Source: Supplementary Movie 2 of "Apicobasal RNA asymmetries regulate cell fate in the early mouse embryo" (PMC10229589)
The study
The authors film living preimplantation mouse embryos to follow where RNA lies inside cells, what affects its position, and whether this matters for cell fate. In outer cells, apical means the side facing the outside of the embryo; basal means the side facing the interior.

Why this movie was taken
It follows RNA and microtubules together during the 16-cell stage. The embryo is from wild-type FVB/N mice, with no drug treatment stated. Magenta is F22, a microinjected dye for total RNA; teal is eGFP-MAP2c, a microtubule label made from mRNA injected at the 1-cell stage. Confocal z-stacks are shown as 3D views. The whole embryo is shown first; a later playback shows a 3D cropped cell, with orange arrowheads added by the authors to point out the microtubule network. The printed clock (h:m:s) runs from 00:00:00, the start of the 16-cell stage, to 05:59:23 in the last frame, and may restart for the playback. The exact frame interval is not stated. Scale bar 10 µm; magnification differs between views.

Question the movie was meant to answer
Do the distributions of RNA and microtubules in outer cells change during the 16-cell stage, and if so, how do they relate in space and time?

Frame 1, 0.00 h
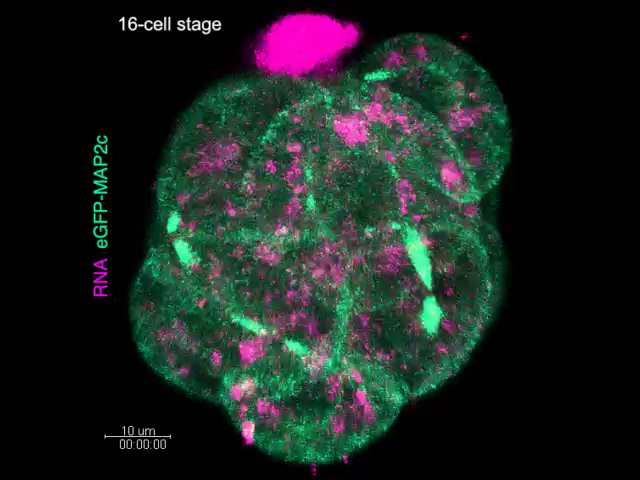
This is a living mouse embryo just after the fourth cleavage. Its outer cells each have an apical surface facing outside and basolateral contacts with neighbours. In other work, outer cells that keep an apical domain tend toward trophectoderm, while enclosed cells form the inner cell mass. Early mouse blastomeres lack centrosomal centrioles, so their interphase microtubules grow from dispersed sites and from the bridges that persist between sister cells. Such tracks could carry RNA, directly or aboard organelles, toward one side of the cell; the movie tests whether RNA and microtubules redistribute together along the apical–basal axis.

The embryo is only now leaving division. Several sister pairs are still joined by dense, MAP2c-rich bundles, arranged as paired wedges with a narrow gap between them, as expected for the remnant of the central spindle flanking a midbody. Elsewhere MAP2c is a diffuse haze with modest enrichment along cell borders, so an organised interphase network is not yet evident. RNA lies in scattered clumps through the cells, some larger patches probably nuclear or nucleolar, with no consistent apical or basal bias. The outer cells still bulge, suggesting that they have not re-flattened after mitosis. The intensely F22-stained body outside is probably a polar body or dying cell.

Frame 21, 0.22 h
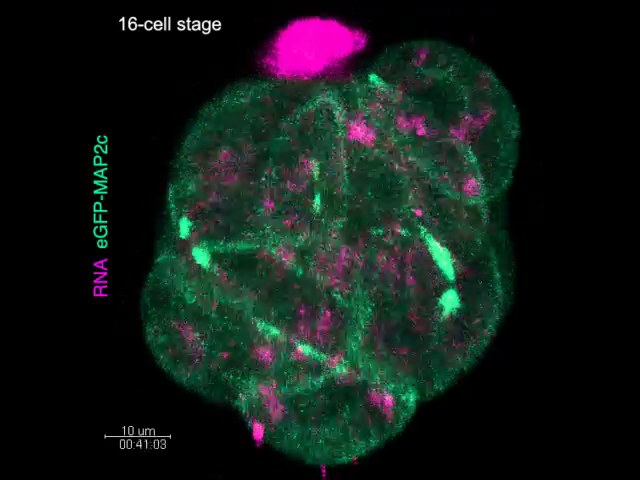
The sister cells are converting their division remnants into interphase bridges rather than dismantling them. By the printed clock 41 minutes have passed, yet every prominent MAP2c-rich pair still flanks its narrow gap. The largest pair has become shorter and slimmer, suggesting that the central-spindle bundles are compacting or losing microtubules at their outer ends. A fine MAP2c streak now runs inward from one bridge, along what may be a cell border. In other work, such bridges seed interphase microtubules; this streak could be an early example, but one strand is weak evidence.

RNA is gathering into fewer, more discrete patches, most clearly in the protruding outer cell opposite the intensely stained body, where many small clumps have given way to patches on either side of a dark, probably nuclear, region, toward the basal corners. The apical cytoplasm of that cell loses RNA signal faster than its basal side, so the basal-to-apical ratio rises from about 2.4 to 3.6, although the basal zone overlaps neighbours in this view. Clustering of RNA-bearing organelles after mitosis could produce this. The other cells show no shared bias, and outer cells remain rounded. Both signals dim across the embryo, MAP2c by about a fifth and RNA by about 30%, so I would not infer RNA loss.

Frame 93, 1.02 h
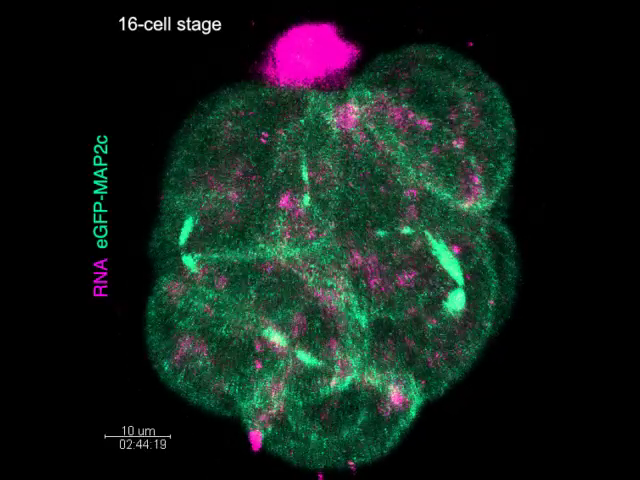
The outer cells are building an interphase microtubule network, denser on the sides facing their neighbours and the interior than beneath the outer surface. By the printed clock, the build-up becomes clear after about two hours: MAP2c thickens into bands along the contacts and around the basal side of the protruding cell opposite the intensely stained body. MAP2c signal rises generally from a low point near one hour, so its uneven pattern is better evidence than its brightness. The streak from one bridge has persisted and broadened, strengthening the case that bridges help organise microtubules, although it may still follow a border. The bridges themselves remain, so their sister cells probably have not undergone abscission.

RNA takes up a basal bias before this network thickens. In that same protruding cell, the basal-to-apical RNA ratio is already about 4 at 0:51, when MAP2c is only about 1.3-fold higher basally, and it stays above 4 to 2:44 as the MAP2c ratio climbs to about 1.5. The RNA lies mainly at the basal corners, overlapping MAP2c-rich regions, while the apical side holds little. Visible growth of basal microtubules therefore probably did not start the bias, although sparse tracks could have carried RNA-bearing organelles; nuclear exclusion and shared crowding in basal cytoplasm also fit, and neighbours contribute to the basal zone. Elsewhere, RNA remains scattered.

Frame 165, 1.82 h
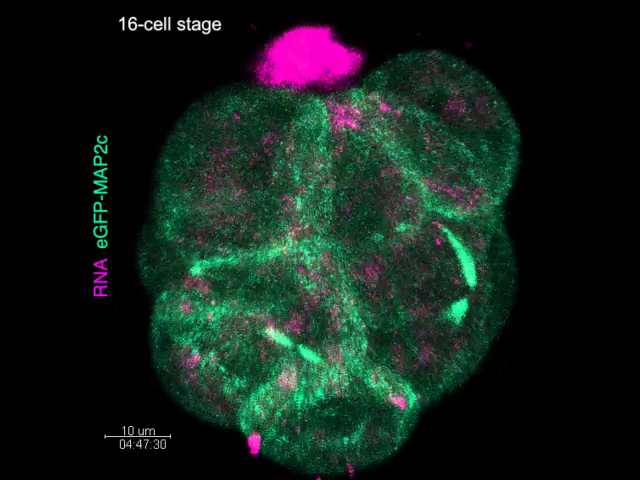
The outer cells are extending their basolateral microtubule network while losing or remodelling some of the bridges left from division. Over two hours by the printed clock, MAP2c bands along cell contacts widen gradually and join into a nearly continuous meshwork through the embryo's interior, while apical cytoplasm stays sparse.

The bridges diverge. One loses its outer arm between about 3:45 and 4:27, while the other arm stays continuous with the thickened inward streak. The largest bridge's halves draw apart from about 4:06, and a thin one fades. Abscission or microtubule disassembly could explain this, though small rotations may contribute. Another bridge stays intact, so the earlier inference of no abscission no longer covers every pair.

RNA increasingly lies among the MAP2c-rich bands. The protruding cell keeps RNA at both basal corners, and its upper neighbour beside the stained body holds much of its RNA along inner contacts, although an outer patch remains. The network's spread alongside this bias fits microtubule-based transport or anchoring, but co-enrichment cannot show which drives which.

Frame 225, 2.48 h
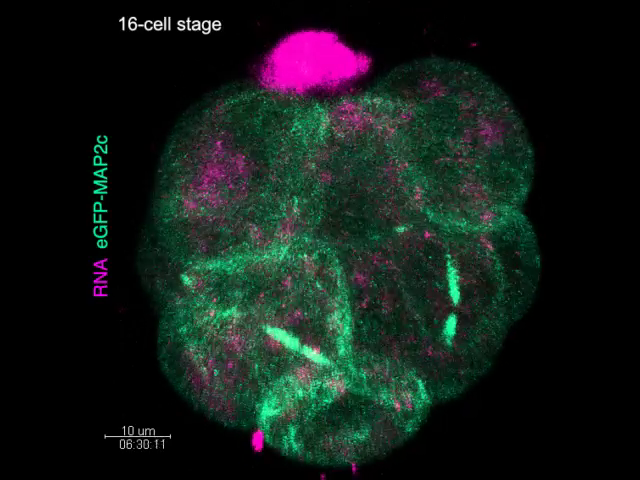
The outer cells' basal RNA bias is weakening, mainly because RNA becomes more diffuse. By the printed clock, the compact RNA at the basal corners of the protruding cell opposite the stained body breaks into smaller spots while a faint haze rises in its apical cytoplasm, so its basal-to-apical ratio falls from about 2.7 to 1.5. By 6:30, patches also lie near the apical side of the protruding neighbour beside the stained body. Dispersal of RNA-bearing organelles could explain this, but rotation or a general rise in diffuse dye signal could too.

From about 5:38, RNA also gathers into a broad, rounded patch in the outer half of the large cell opposite the largest bridge. This patch is poor in MAP2c, with about three quarters of the signal around it by 6:30, and an RNA patch has lain in that part of the cell since the start. It is therefore probably nuclear or nucleolar, and weak evidence for movement toward the apical side.

MAP2c bands thin along the upper contacts, while one interior band sharpens along a border; in the cell opposite the stained body, MAP2c becomes strong along the lateral sides. The basolateral network is therefore probably being remodelled rather than simply growing.

The largest bridge's halves realign across a narrow gap, and the intact bridge closes into nearly one rod. The earlier suggestion of abscission in the largest bridge now looks wrong: its arms had probably only bent or tilted.

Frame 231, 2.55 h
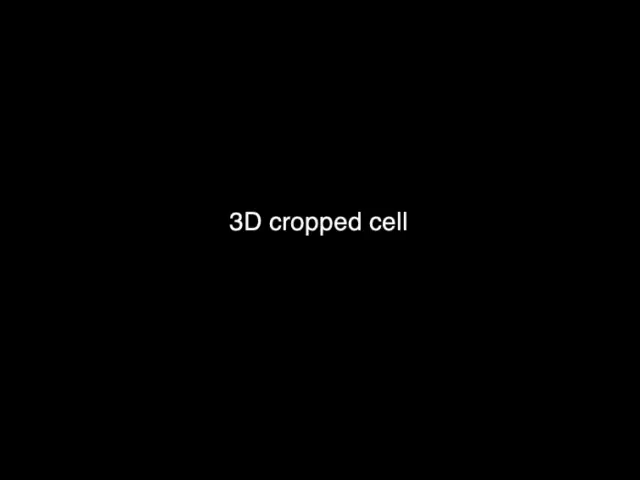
The embryo shows no new behaviour here: the whole-embryo sequence ends at 6:30 by its printed clock, and a title announces a single cropped cell. The system's last visible state therefore stands, with several sister cells still joined by MAP2c-rich bridges, a largely basolateral microtubule meshwork, and RNA patches in the outer halves of some outer cells.

Isolating one cell should help with the main open question. In the intact embryo, neighbouring cells overlap and tilt, so an apparent move of RNA from basal to apical could be rotation or nuclear signal. Within one cell whose apical surface and basal side can be followed, real redistribution should appear as RNA moving relative to that cell's own nucleus and borders. If microtubules carry or anchor the RNA, the network should extend or shift with it, or slightly before it; RNA moving where MAP2c does not would weaken that idea.

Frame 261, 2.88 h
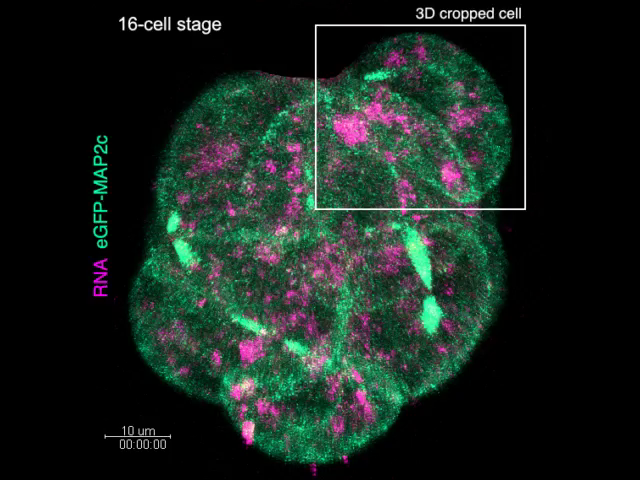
The embryo is back at the start of the 16-cell stage, with the printed clock reset to 00:00:00, so this is a baseline rather than a later response. The bridges between sister cells are again wide, MAP2c-rich wedges, and little interphase network has formed.

The boxed cell is a rounded, protruding outer cell, apparently the one beside the stained body, which is no longer shown. Its RNA starts in several places: small patches under the apical surface, a lateral cluster, and denser patches along its inner contacts, though some of these may belong to the neighbour beneath. Some basal RNA was thus probably inherited through division, which weakens the case that its later basal bias there arose entirely by transport.

Its MAP2c forms a diffuse haze, thin lines along its inner borders and one short rod, probably a bridge remnant. With few tracks visible, later network growth and RNA movement can be compared within this cell.

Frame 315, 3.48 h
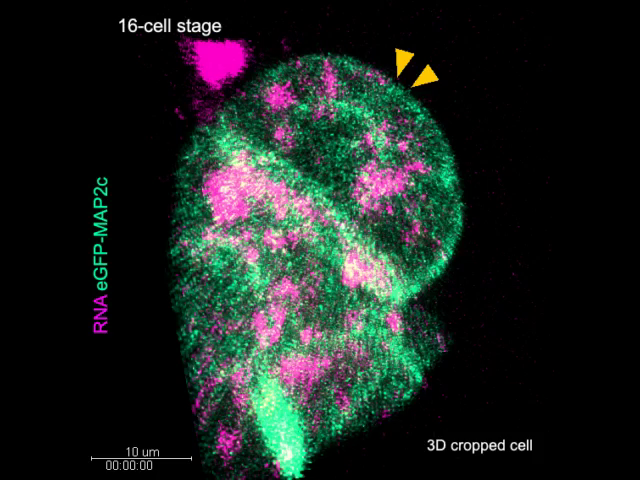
No biological time passes here: the clock still reads 00:00:00, and the crop only shows the protruding outer cell's starting state more clearly. Its MAP2c is densest in a band along the basal contact with the cells beneath, continuing up one lateral side. Under the apical surface marked by the authors' arrowheads, MAP2c is only a thin, grainy rim without clear filaments, so this is a useful baseline for judging any later apical network.

RNA is already richest along that basal band and overlaps it, especially toward its two ends, although some may lie in the neighbour across the contact. Smaller apical patches and a cluster beside a dark, probably nuclear, region hold the rest. The basal bias therefore appears to exist before an extensive network does, perhaps because RNA and microtubules share basal cytoplasm.

The short rod I assigned to this cell is absent from the crop, so it probably belongs to another cell or depth; the large bridge arm lies in the cells beneath.

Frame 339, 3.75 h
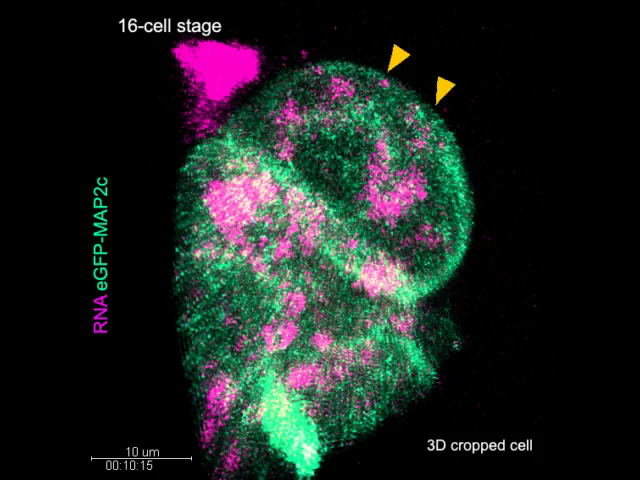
The protruding outer cell is probably settling into interphase, with RNA-rich cytoplasm arranging around its re-formed nucleus. Over ten minutes by the printed clock, the RNA cluster on the nucleus's lateral side lengthens along the dark, probably nuclear, region, and the small patches on the opposite side line up along its other edge. Dynein-driven clustering of RNA-bearing organelles could do this, but so could passive exclusion by an expanding nucleus or a slight change in the cell's orientation.

MAP2c thickens modestly along the outer rim on the side away from the stained body, while the apical surface at the arrowheads stays thin and grainy. Any apical network is therefore at most beginning, and RNA there remains in small patches.

The largest "basal" RNA patch lies mostly beyond the MAP2c band, probably in the neighbour, but the patch at the opposite basal corner straddles the band, and RNA just inside the contact is still about twice as strong as near the apical surface. The cell's early basal bias is therefore probably real but modest. The bridge arm beneath persists.

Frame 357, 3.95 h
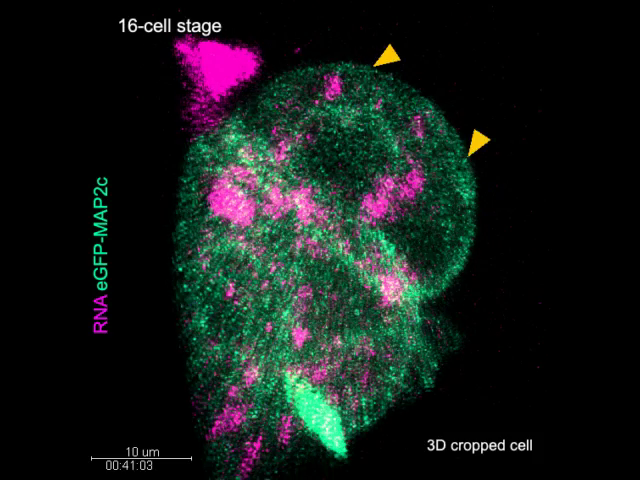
The protruding outer cell is clearing RNA from its apical side before any clear apical microtubule network forms. By 41 minutes on the printed clock, scattered apical RNA has dwindled to one compact patch and a few spots, while RNA along the basal contact persists, so the basal-to-apical ratio rises from about 2 to 3. The cluster on the nucleus's lateral side has lost its apical-pointing arm, compacted, then stretched obliquely away from the basal contact. Clustering or basal transport of RNA-bearing organelles could do this, as could crowding in basal cytoplasm. The nucleus is probably the round dark region bounded by a MAP2c-rich rim; the second MAP2c-poor region, which darkens on the cluster's basal and lateral side, has no such rim.

MAP2c dims throughout the cell, basal band included, and basal MAP2c changes little relative to apical, so neither the fainter lateral rim nor the patchier basal band is good evidence of local loss. A short MAP2c streak now reaches from the basal corner toward the RNA cluster, a possible track. Beneath the arrowheads, which now stand farther apart, MAP2c remains thin and grainy.

In the cells beneath, the bridge arm slims and tapers while faint streaks extend inward from near its tip, consistent with bridge compaction and perhaps microtubule outgrowth. Several larger RNA patches there have shrunk or broken up.

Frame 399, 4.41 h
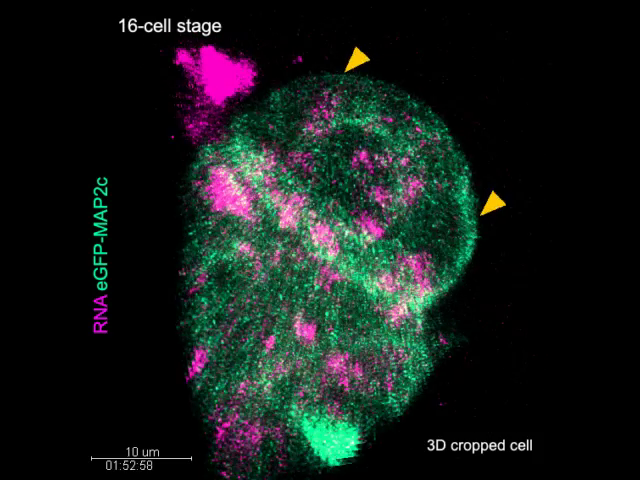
The protruding outer cell reaches a strong basal RNA bias while its microtubule signal is near its lowest, then rebuilds that signal across the whole cell. By the printed clock, the basal-to-apical RNA ratio climbs from about 3 to nearly 4 by 1:02–1:12, with the apical cytoplasm almost cleared, and eases to just under 3 by 1:53. MAP2c is faintest at about 1:02–1:12; from 1:32 the basal band becomes a stronger, more continuous meshwork, but apical MAP2c recovers at least as much, so this is not selective basal growth. RNA patches line the band, and RNA at the basal corner spreads. The cluster between the two dark regions repeatedly splits and rejoins, its larger part settling nearer the basal contact before breaking into small spots.

This order argues against new basal microtubules being what first drew the RNA there. Sparse tracks, retention on those already present or crowding in basal cytoplasm fit better, and some patches may belong to the neighbour beneath.

MAP2c also thickens along the lateral rim, reaching the lower arrowhead by 1:42–1:53, possibly an early cortical network. The upper apical rim stays sparse, with only scattered RNA below. The bridge arm beneath becomes short and blunt, through microtubule loss or tilting.

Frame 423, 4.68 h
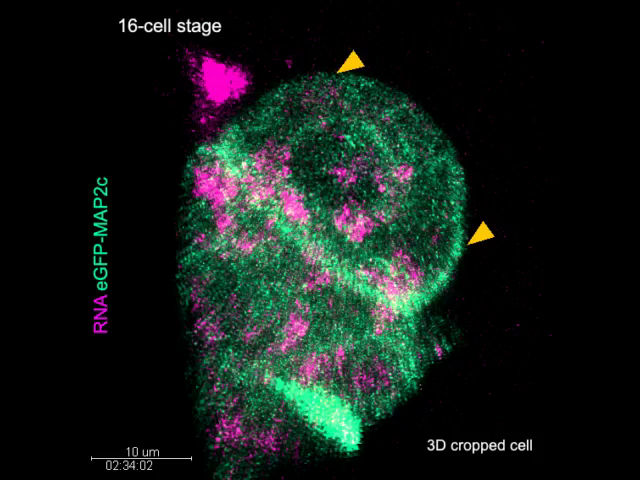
The protruding outer cell is holding a basal bias in both RNA and microtubules. By the printed clock, from 1:53 to 2:34, its RNA patch beneath the upper arrowhead thins steadily to faint specks, while RNA at the basal corner stays concentrated where MAP2c is strongest. A patch also builds beside the nucleus at the opposite basal corner. Transport or retention of RNA-bearing organelles on basal microtubules fits this, although RNA spreading from the large patch in the neighbour may add to that second accumulation.

The basal MAP2c band narrows midway but stays continuous with the lateral rim, whereas the upper apical side keeps only a grainy haze. An apical network is therefore not yet established.

RNA inside the MAP2c-poor region compacts until about 2:24, then loosens; some of it may be nucleolar, so the cluster I described as lying beside the nucleus may be partly inside it. The bridge arm beneath is long and tapered again by 2:03, so its earlier shortening was probably tilt rather than microtubule loss.

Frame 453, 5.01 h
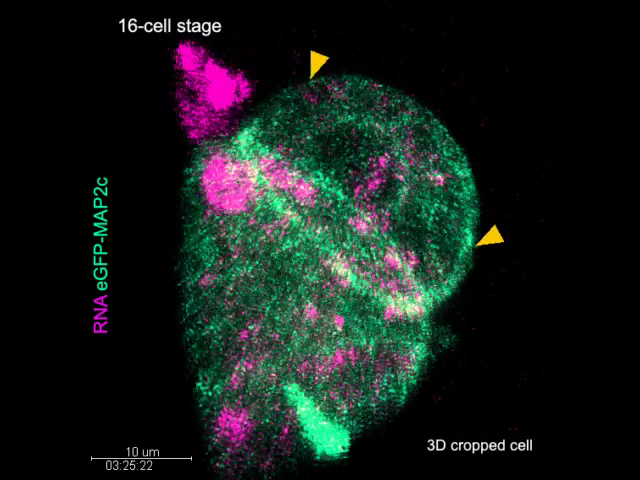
The protruding outer cell keeps its basal bias, but it is loosening its RNA cluster at the basal corner. By the printed clock, this RNA is compact on the MAP2c band at 2:44, stretches inward from it by 2:54, and by 3:15 partly encircles a small dark area before breaking into spots; some stays on the band. The cluster beside or within the nucleus also fragments, forming a loose chain toward the basal side. RNA-bearing organelles may be leaving and joining basal microtubules, although tilting could spread them too.

Basal MAP2c becomes broader and more diffuse midway, with a second strand beside the nucleus. Apical MAP2c remains mostly grainy, so the RNA's inward spread has no clear apical network to follow.

In the cells beneath, RNA briefly forms a rod extending from near the bridge tip toward the basal band, then fragments. That alignment fits transport along bridge-derived microtubules, but no continuous MAP2c track is resolved. The neighbour's patch beside the stained body rounds up, suggesting organelle clustering.

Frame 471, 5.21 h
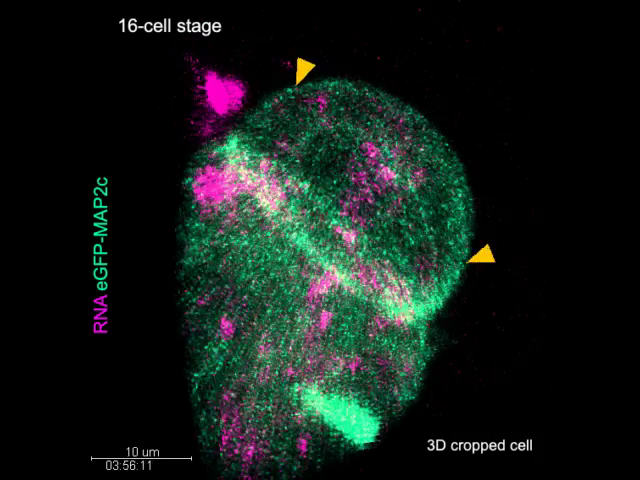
The protruding outer cell is consolidating its basal microtubule network, and much of its RNA stays along it. By the printed clock, from 3:25 to 3:56, the broad, broken MAP2c band becomes a straighter, nearly continuous one linking both basal corners, probably through bundling along the contact. RNA at the corner away from the stained body gathers on the band at 3:45, then stretches along its inner side by 3:56, so the loosening I reported was not a lasting departure. Retention of RNA-bearing organelles on basal microtubules fits this.

The central RNA cluster takes another course: it gathers at 3:35, curves around a small dark area, then spreads slightly apically. Only a small patch lies near the upper arrowhead, and MAP2c there remains grainy, so an apical shift is not established.

The neighbour's rounded patch shrinks as RNA beside it overlaps the band more, perhaps through redistribution. The bridge arm beneath persists but swings sideways, so some apparent rearrangement may be rotation.

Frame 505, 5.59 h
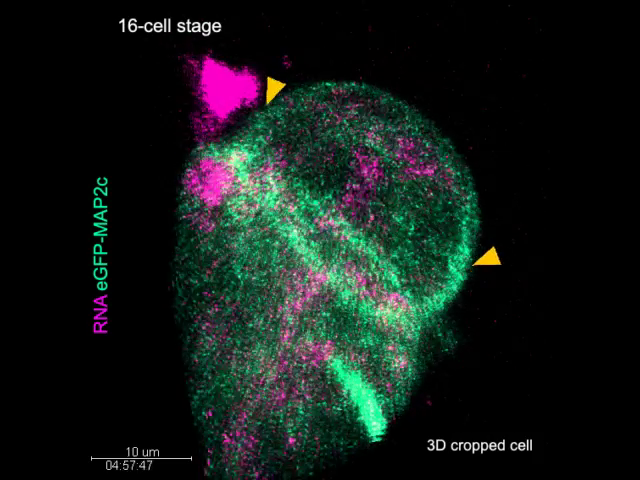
The protruding outer cell is broadening its basolateral microtubule network while its RNA becomes less basal. By the printed clock, the single basal MAP2c band loosens after 4:16, and by 4:57 a second strand curves between it and the rounded, probably nuclear, region, so the consolidation I reported was temporary. MAP2c is also strong along the lateral rim, reaching past the lower arrowhead by 4:57, but the upper apical rim remains grainy and apical MAP2c falls slightly. Basal MAP2c therefore gains on apical MAP2c, while the basal-to-apical RNA ratio slips from about 2.9 to 2.4. The two distributions are separating rather than moving together.

RNA at the basal corner stretches into a chain between the strands by 4:37, then becomes more diffuse, as if RNA-bearing organelles occupy the widening basal meshwork. The central RNA separates into two patches: one lies within the MAP2c-poor nucleus from about 4:47, probably nuclear or nucleolar, and the other lies lateral to it, farther toward the apical side. The second hints at apical movement, but no MAP2c track clearly reaches it, and tilt remains possible.

In the cells beneath, RNA stays near the bridge tip from 4:16 while the arm bends and slims, consistent with local anchoring.

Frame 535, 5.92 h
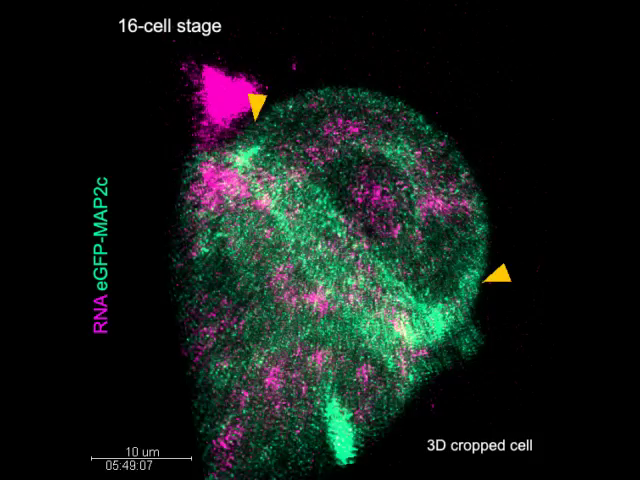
The protruding outer cell now holds RNA on both sides of its nucleus, while its microtubules stay concentrated basally. By the printed clock, a patch appears beneath the upper apical surface at 5:08 and persists, with others along the lateral side of the nucleus, and basal RNA thins, so the basal-to-apical RNA ratio drops below 2 by 5:49. Apical MAP2c does not rise with it: what remains there is mostly a thin rim around the nucleus that was present from the start, without resolved filaments beyond it. Outward movement or dispersal of RNA-bearing organelles fits, but reorientation of the cell or diffuse dye signal could contribute, and a growing apical network is not visible as the route.

Part of the central RNA lies inside the well-defined MAP2c-poor oval, most clearly from 5:18, so it is probably nuclear, perhaps nucleolar; my reading of its earlier movements as cytoplasmic transport now looks doubtful.

The two basal strands merge by 5:28, then broaden. MAP2c concentrates at the corner below the lower arrowhead while the rim above it thins, and the RNA chain there condenses into a small overlapping focus, consistent with local retention. In the cells beneath, the bridge tip draws away from nearby RNA, weakening the anchoring idea.

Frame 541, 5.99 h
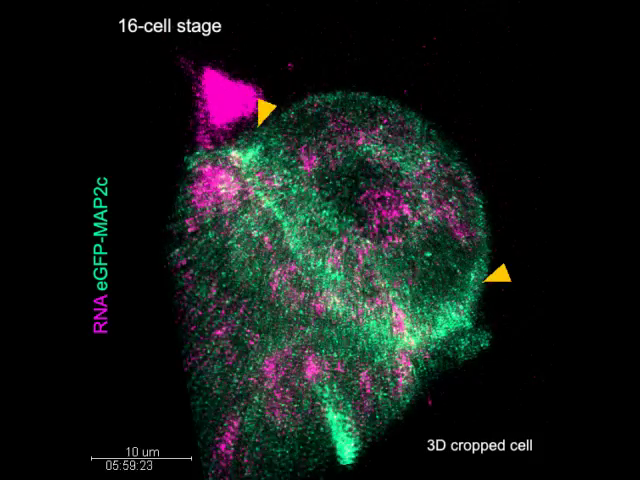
The protruding outer cell ends the movie with RNA on both the apical and basal sides of its presumed nucleus, and a microtubule network still densest basolaterally: basal RNA is only about 1.6 times apical RNA, but basal MAP2c is still more than twice apical. In these last ten minutes, the broad apical RNA patch breaks into smaller spots and the lateral patch stretches along the cortex, so apical RNA persists but stays mobile. Basal MAP2c sharpens into a strand toward the stained body and spreads from the opposite corner up the lateral rim, while the RNA focus there lengthens across the band.

The central RNA now sits against the edge of the MAP2c-poor oval, so how much of it is nuclear is unclear, although a MAP2c rim still outlines the oval's apical side.

The arrowheads now bracket almost the whole free surface. The authors use them to mark an expanding, denser apical network, but in this view MAP2c along the rim between them is fainter than at the start and no denser than toward the lateral corner, so I cannot confirm that expansion here.

Overall, this cell strengthens a modest initial basal RNA bias early, keeps it to about 3:15, then partly loses it while its microtubules remain basolateral. Transport or anchoring on microtubules is compatible with the overlap, but basal MAP2c alone does not predict RNA position, and without perturbation, shared cytoplasmic crowding and cell rotation remain possible.

